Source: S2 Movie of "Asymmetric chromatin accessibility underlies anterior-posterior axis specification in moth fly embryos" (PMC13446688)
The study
The authors assemble the moth fly genome, map open chromatin and gene expression in single embryos during the nuclear cleavage cycles, and use RNA interference to test what the transcription factors Zelda and Odd-paired do.

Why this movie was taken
It shows the fruit fly, Drosophila melanogaster, for comparison with moth fly embryos injected with zelda double-stranded RNA. Both embryos carry Cry2-zelda, a Zelda protein fused to the light-responsive Cry2 module, which blue light inactivates. Top: embryo imaged at the permissive wavelength, 594 nm (zld+). Bottom: embryo imaged at the restrictive wavelength, 488 nm (zld-). They were recorded separately on a confocal microscope and aligned at the start of nuclear cycle 14 (NC14), which is time 0. The images are greyscale and look like transmitted light; no fluorescent marker is described. The printed clock runs from -72 to 74 min; the stated frame interval is 30 s. Scale bar 50 µm.

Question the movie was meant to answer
How does development before and during NC14 compare between embryos with and without Zelda activity?

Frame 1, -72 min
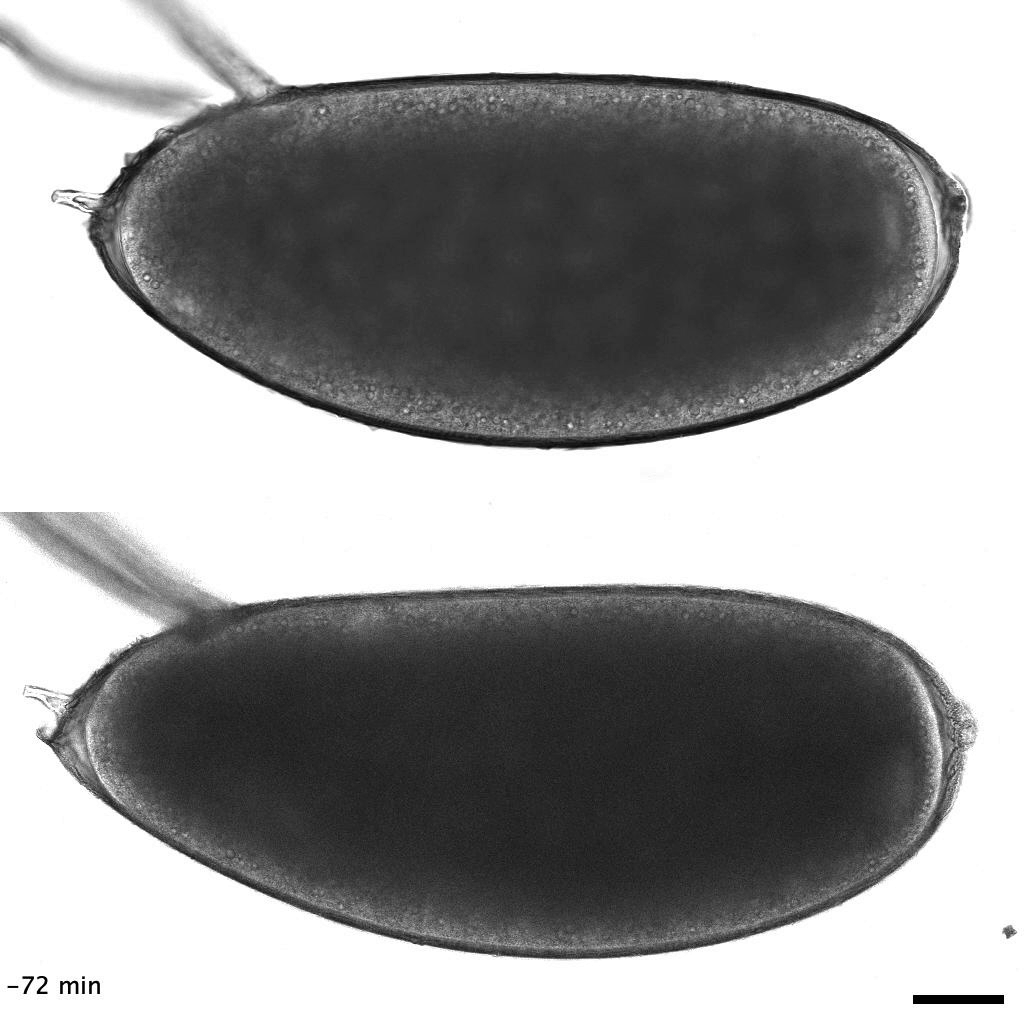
Each embryo is a syncytium: one large cell in which nuclei divide rapidly and almost synchronously in shared, yolk-rich cytoplasm, without cytokinesis. The micropyle and dorsal appendages place anterior to the left and dorsal up. In *Drosophila*, maternal RNAs and proteins drive these early cycles. Nuclei reach the cortex around NC9-10, pole cells bud posteriorly, and the cycles lengthen until NC14, when membranes enclose about 6,000 nuclei and gastrulation follows. Zelda, a maternally supplied pioneer factor, binds early enhancers, helps open their chromatin and so enables zygotic transcription. Blue light inactivates Cry2-Zelda here, so the comparison asks which steps run on maternal supplies and which need Zelda-dependent genes.

Both embryos now appear to be in pre-blastoderm cleavage. Light-scattering yolk fills the interior, surrounded by a thin, clearer periplasm with vesicles and droplets, and neither shows a row of cortical nuclei, furrows or pole cells. The dividing nuclei are therefore probably still deep in the yolk. Faint pale patches there in the zld+ embryo, including one beneath the posterior cortex, could be cytoplasmic islands around nuclei, but this is uncertain. The darker zld- interior may simply reflect stronger scattering at 488 nm. No developmental difference is evident yet.

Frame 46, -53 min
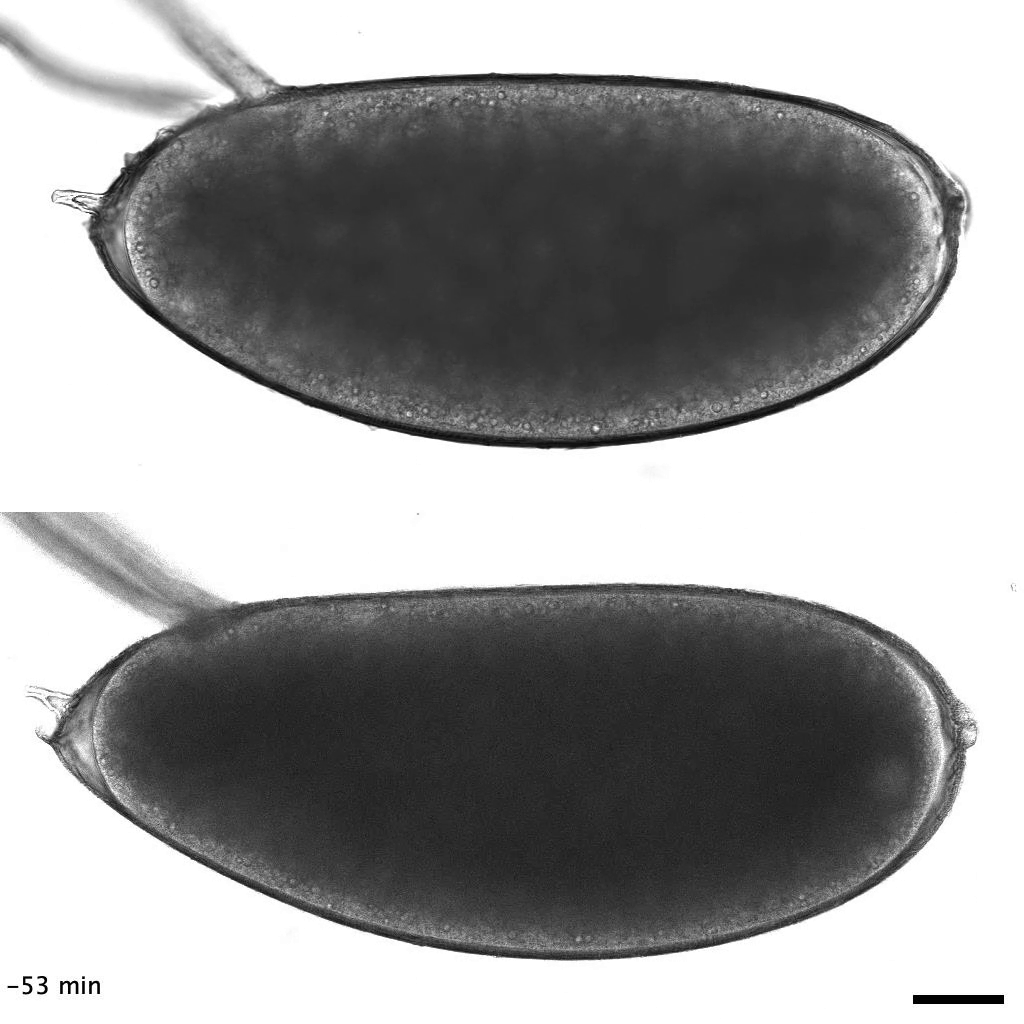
The zld+ embryo is probably bringing its nuclei to the cortex, the step that turns a cleaving syncytium into a syncytial blastoderm. Pale patches in its yolk give way to a broader, scalloped clear zone beneath the surface, most evident from about -56 min. This fits cytoplasmic islands moving outward with their nuclei, as microtubules are known to drive in *Drosophila*, although the nuclei themselves are not resolved. From about -55 min its posterior surface turns uneven, and by -53 min small bumps stand in the fluid-filled gap, probably the first pole buds, where nuclei reach the germ plasm.

The zld- embryo keeps a posterior surface free of such bumps. The pale arc that lay just beneath it from the start rounds into a patch by about -65 min and persists, possibly a cytoplasmic island. Its darker yolk hides comparable detail. The embryo surface also draws back slightly further from the envelope at the anterior pole in both embryos, suggesting cortical contraction. Any lag in zld- is small or uncertain, as expected if maternal supplies run these cycles.

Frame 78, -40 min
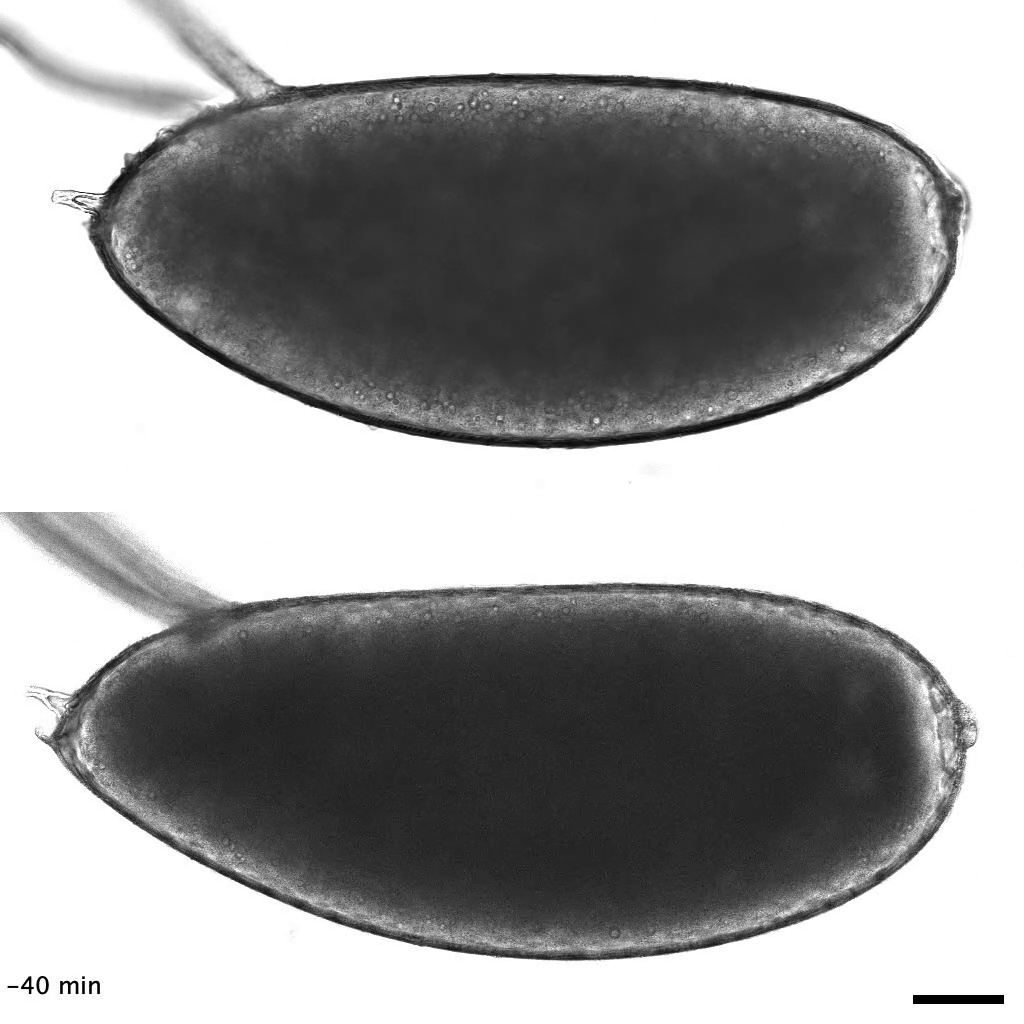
Both embryos have now formed pole cells, the germline precursors, and are entering the syncytial blastoderm stage. The zld+ posterior bumps enlarge into rounded pole buds by about -47 min. The zld- surface turns lumpy at about -52 to -49 min and carries similar rounded cells by -47 to -44 min, so any lag is only a few minutes. In *Drosophila*, maternal germ plasm and nuclear centrosomes drive this budding, and pole cells stay largely transcriptionally silent, which fits its going ahead with little Zelda. Zelda is not irrelevant to it, however: zelda knockdown embryos in other work average 13.7 pole cells instead of 19.2 and let germ plasm spread (PMC9812407), defects this movie cannot resolve.

The periplasm becomes clearer rather than wider, and in zld+ the droplets sit deeper, probably displaced by arriving nuclei. Faint cortical scalloping, probably the first somatic buds, peaks at about -47 min in both embryos. It fades at about -41 min in zld+ and -44 min in zld-, probably the NC10 mitosis, and is returning in both at -40 min. The anterior gap has nearly closed in zld+ but only narrowed in zld-, suggesting the cortex is relaxing.

The zld- posterior patch, now joined by a second, stays in the yolk rather than surfacing, so it may instead mark yolk nuclei.

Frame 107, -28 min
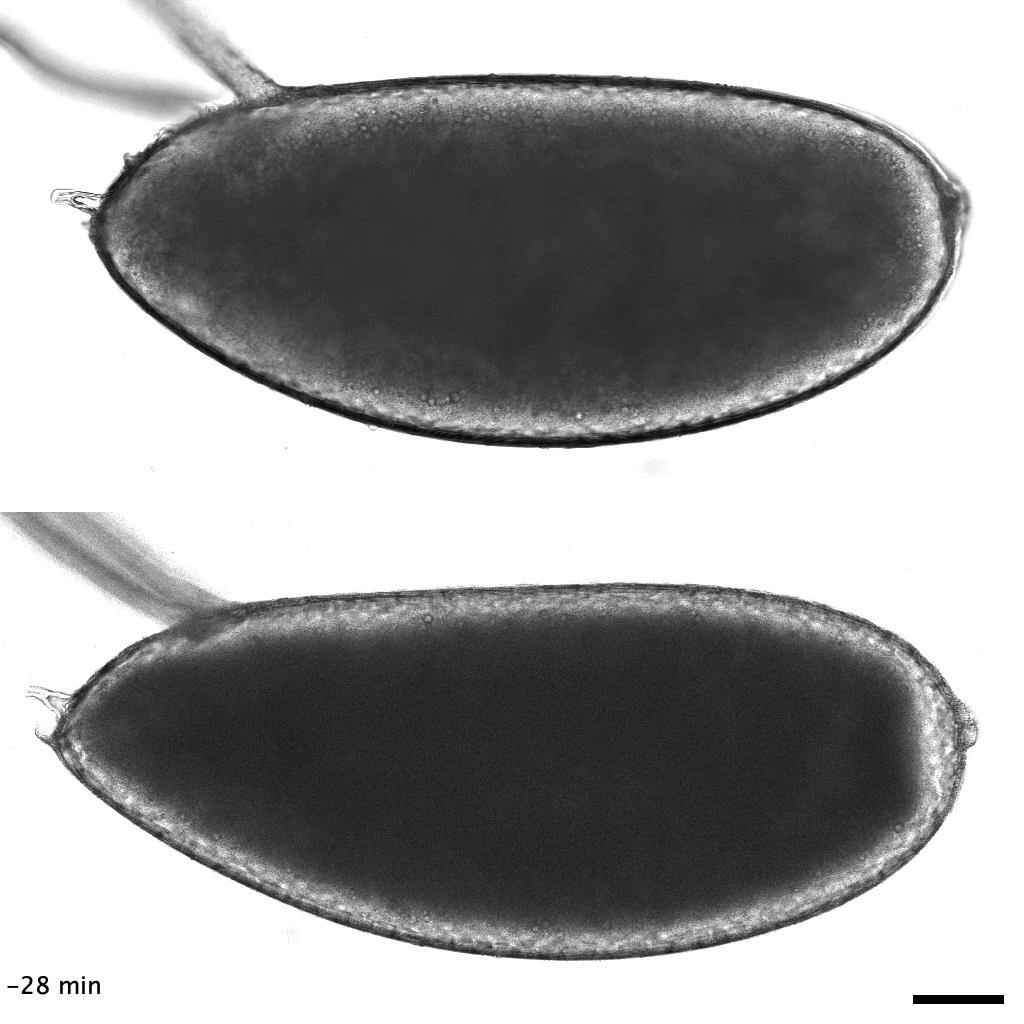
Both embryos are now in the syncytial blastoderm cycles, with nuclei dividing in the cortex while the yolk is kept deeper. The zld+ surface develops a row of small bumps, clear at about -36 min, which fades to its weakest at about -31 min and returns by -28 min. This fits somatic buds, the actin-rich caps over each nucleus, flattening in mitosis and re-forming over the daughters. Counting back from NC14, the interval probably spans NC11 to NC12, though no spindles are resolved.

The zld- embryo passes through the same sequence about 3 min earlier on this clock: its cortical pattern is strongest near -38 min, fades at about -34 min and is recovering by -30 min. Its mottled clear layer is of comparable width, about 18-19 µm from the envelope to the yolk edge in both embryos at -28 min, with bright patches probably marking cytoplasm around cortical nuclei. Its yolk boundary sharpens, so cortical clearing and nuclear division continue without Zelda activity, consistent with maternal control.

The posterior gap closes in both embryos, and the zld+ pole cells become hard to distinguish, probably because they are compressed or out of focus. The posterior yolk patches of zld- also fade, so their identity remains open.

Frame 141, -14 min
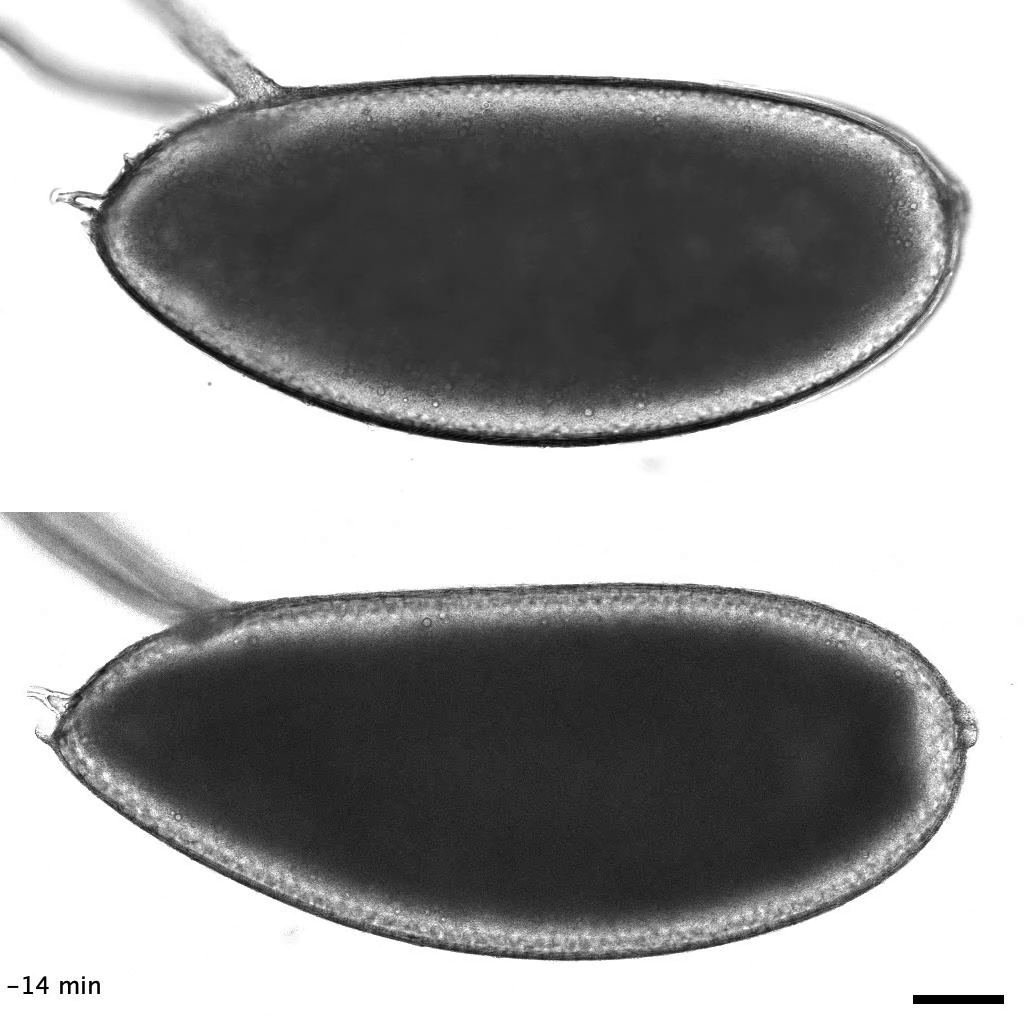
Both embryos have probably completed the nuclear division that ends NC12 and entered NC13, the last syncytial cycle before NC14. In zld+, the bumpy cortical pattern is strong at about -26 to -24 min, dissolves into an even, granular layer with least contrast at about -19 min, and returns as a finer row by -14 min. This fits somatic buds flattening in mitosis and re-forming over more crowded daughters, and it supports the earlier cycle assignment.

The zld- cortex also loses its mottling, with least contrast at about -22 min, and regains a finer, more regular pattern by -14 min. It therefore stays about 3 min ahead on this clock, while the interval from the previous division is about 12 min in both embryos. Zelda is known to activate many genes by this stage, but losing its activity does not visibly change NC12 length or block this round of division and cortical reorganisation, probably because maternal cell-cycle and cytoskeletal proteins suffice.

Pale patches persist in the posterior zld+ yolk, possibly marking yolk nuclei, which remain inside. Neither embryo shows cellularisation furrows yet.

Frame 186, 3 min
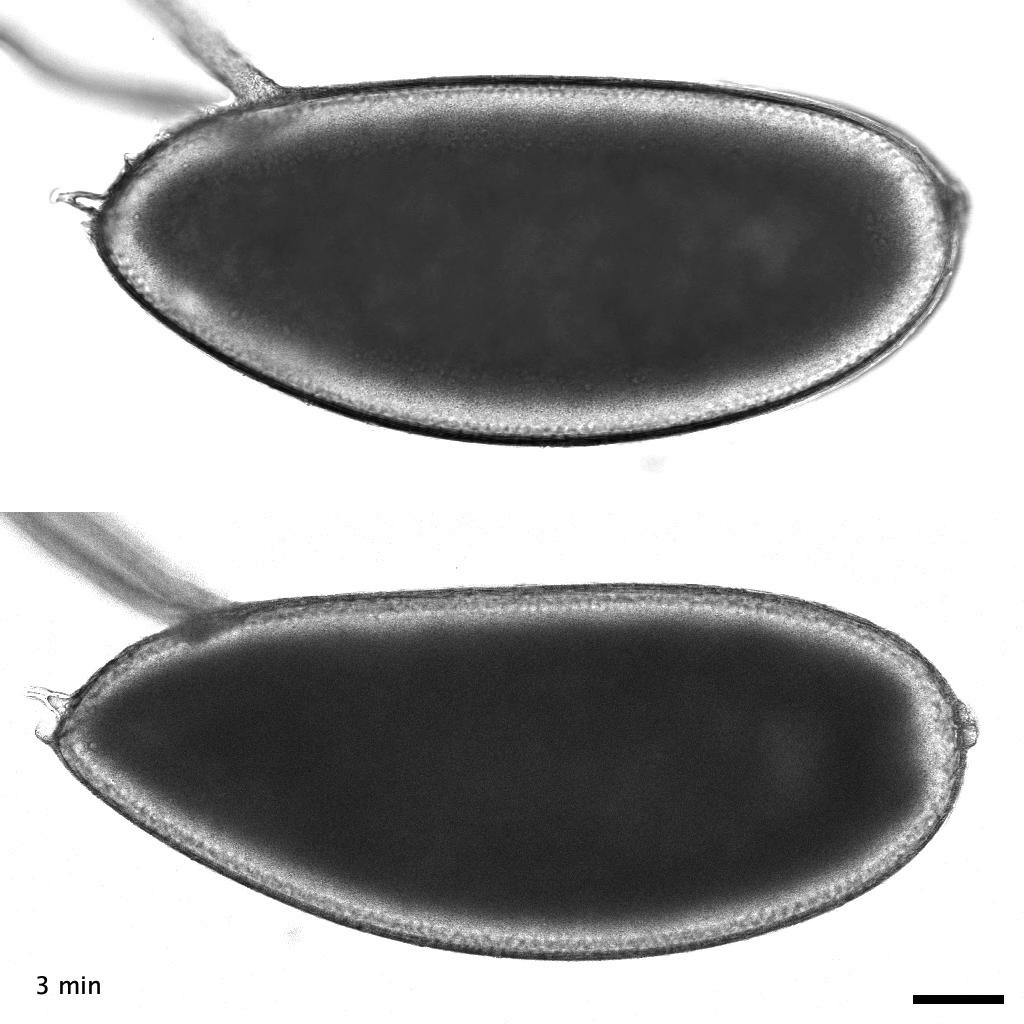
Both embryos complete the last synchronous syncytial division and enter NC14, the long interphase in which *Drosophila* normally cellularises and greatly increases zygotic transcription. The bumpy cortical pattern of NC13 persists to about -8 min, begins to lose contrast by -5 min and blurs into an even, granular layer at about -2 to 0 min. By 3 min it returns as a finer row, probably somatic buds re-forming over more closely packed daughter nuclei.

The zld- embryo follows the same sequence. Alignment at time 0 forces the two to coincide there, but the spacing from the previous division does not: it is about 17 min in zld+ and 20 min in zld-, whereas NC12 was equal. NC13 therefore appears about 3 min longer without Zelda activity. With one separately recorded embryo per condition, temperature or light stress could explain this as well as Zelda, whose loss is thought to disturb mitosis only indirectly, through missing gene products (PMC9434156). Maternal regulators probably still drive the division itself.

Droplets become sparser in the zld+ periplasm, leaving clearer cytoplasm near the nuclei. A pale posterior yolk patch is again visible in zld-, so it had not permanently dispersed; it may mark yolk nuclei. No ingressing furrows are visible yet in either embryo.

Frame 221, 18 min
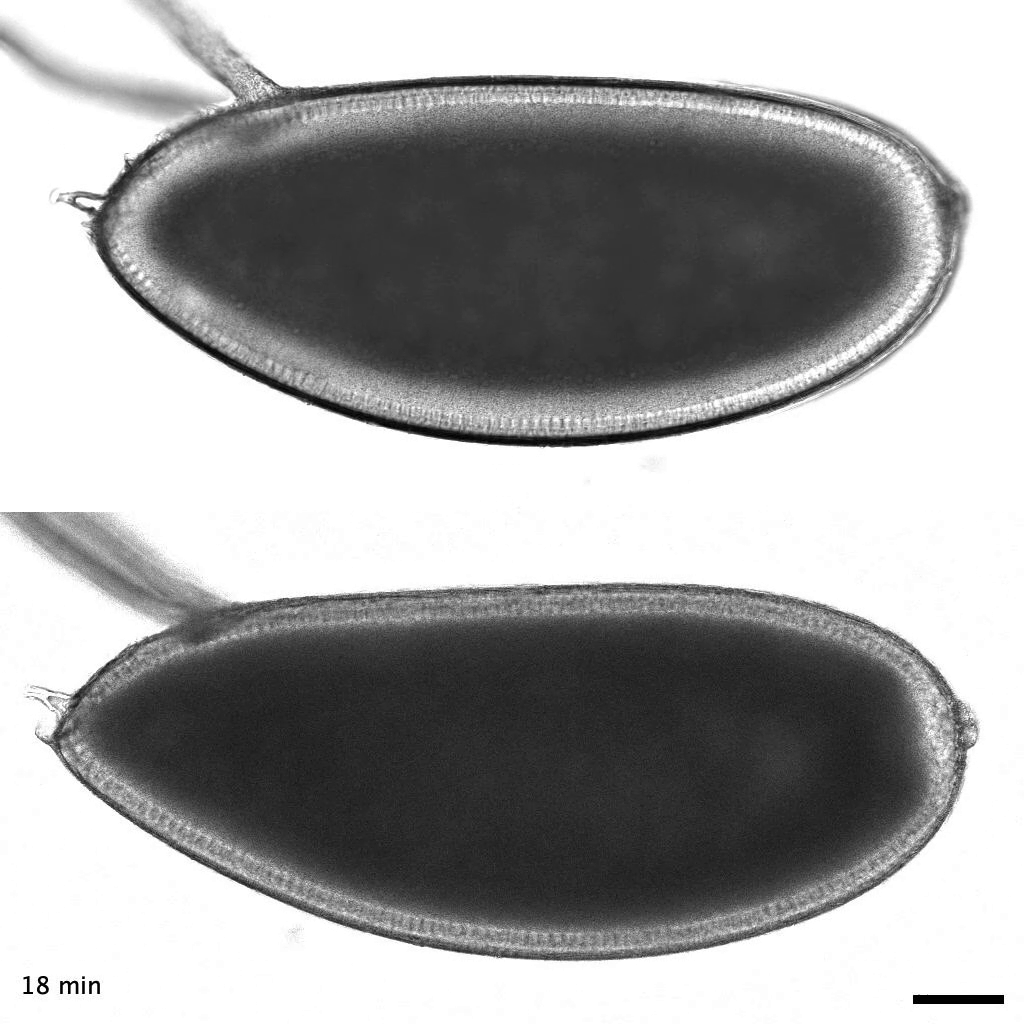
Both embryos are in early NC14 interphase, with cortical nuclei lengthening perpendicular to the surface as cellularisation begins. In zld+, the rounded, clear profiles at 3 min become narrow upright units by about 10-13 min and form a regular palisade by 18 min. Microtubule baskets and newly made lamina proteins such as Kugelkern are known to drive this nuclear elongation. A faint line crosses the units from about 12-15 min, only 3-4 µm below the surface, probably the front of the membrane furrows in their slow phase.

The zld- embryo also develops upright striping, clearest ventrally, so early cortical polarisation does not visibly fail without Zelda activity. Maternal cytoskeleton and Zelda-independent transcription could suffice for this step. No comparable moving line is seen there, though so shallow a front could be hidden.

A possible first difference lies deeper: the zld+ yolk retreats, most ventrally, where its edge moves from about 22 to 27 µm below the envelope, whereas the bright zone in zld- thins and dims, with its edge at 18-19 µm. This could reflect weaker basal cytoplasmic clearing, but different wavelengths and single embryos make it tentative. No mitotic loss of the pattern occurs in either, consistent with the prolonged interphase.

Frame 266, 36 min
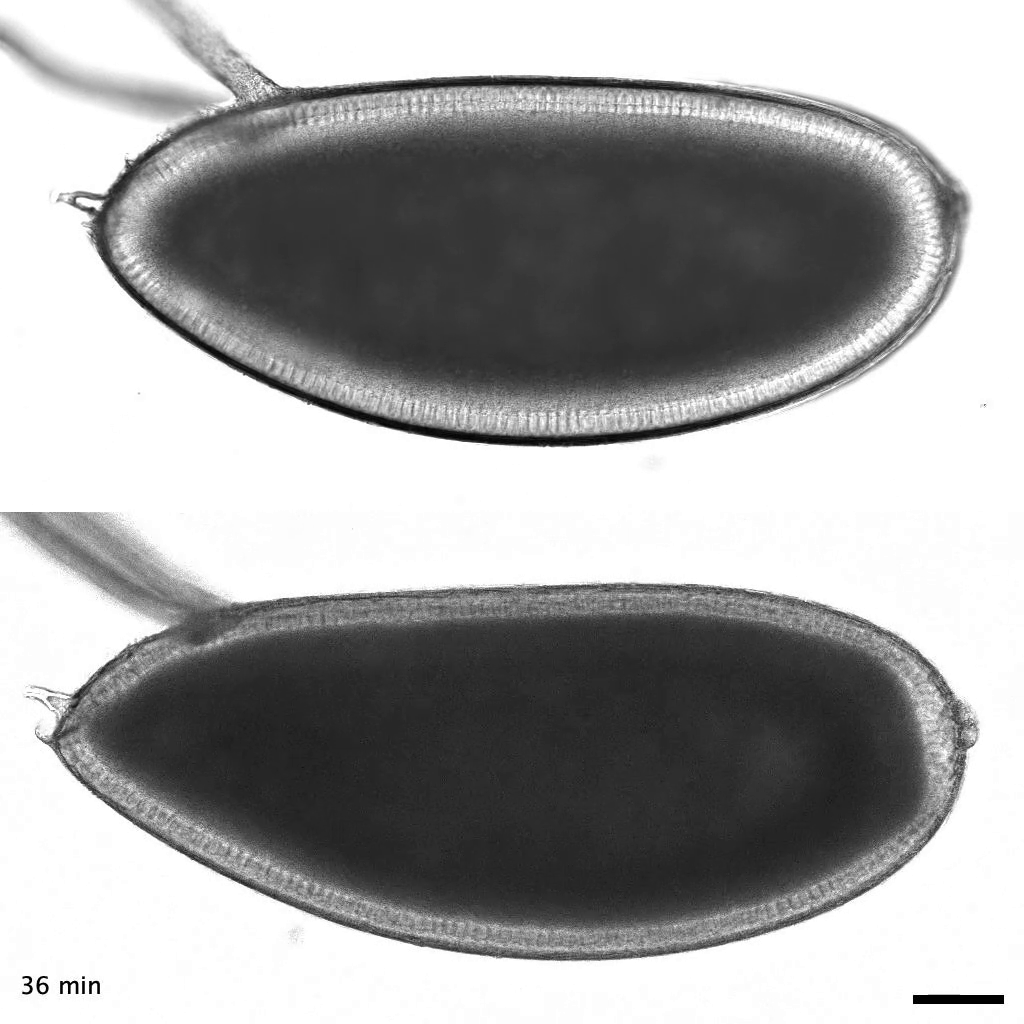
The zld+ embryo is continuing cellularisation while its cortical nuclei lengthen. Its palisade becomes taller and more sharply striped over the interval, most clearly by 33-36 min along the ventral and posterior cortex, with a broad clear cytoplasmic layer still beneath it. Membrane advances between the nuclei, probably fed by vesicle delivery and guided by actomyosin at the furrow tips: the thin line marking the front creeps inward at about 0.15 µm/min until 30 min, then accelerates. By 36 min it lies about 11 µm below the surface ventrally and 8 µm dorsally, so the switch from slow to fast ingression falls here and comes first on the ventral side.

The zld- embryo keeps upright striping, clearest antero-ventrally, but its units lengthen little, by about 2 µm ventrally against 3-4 µm in zld+, and become indistinct dorsally. No front descends through them. The two embryos are therefore diverging. In other *Drosophila* work, loss of Zelda causes cellularisation defects (PMC9434156), and Zelda promotes early expression of cellularisation genes such as *slam*, *nullo* and *serendipity-alpha*, so weak furrow advance is a plausible cause. Poorer contrast at 488 nm alone is unlikely to hide a front this regular.

The clear layer under the zld- cortex stays thin, except at the posterior, where the yolk edge flattens. This supports the tentative basal-clearing difference. Neither embryo shows gastrulation movements.

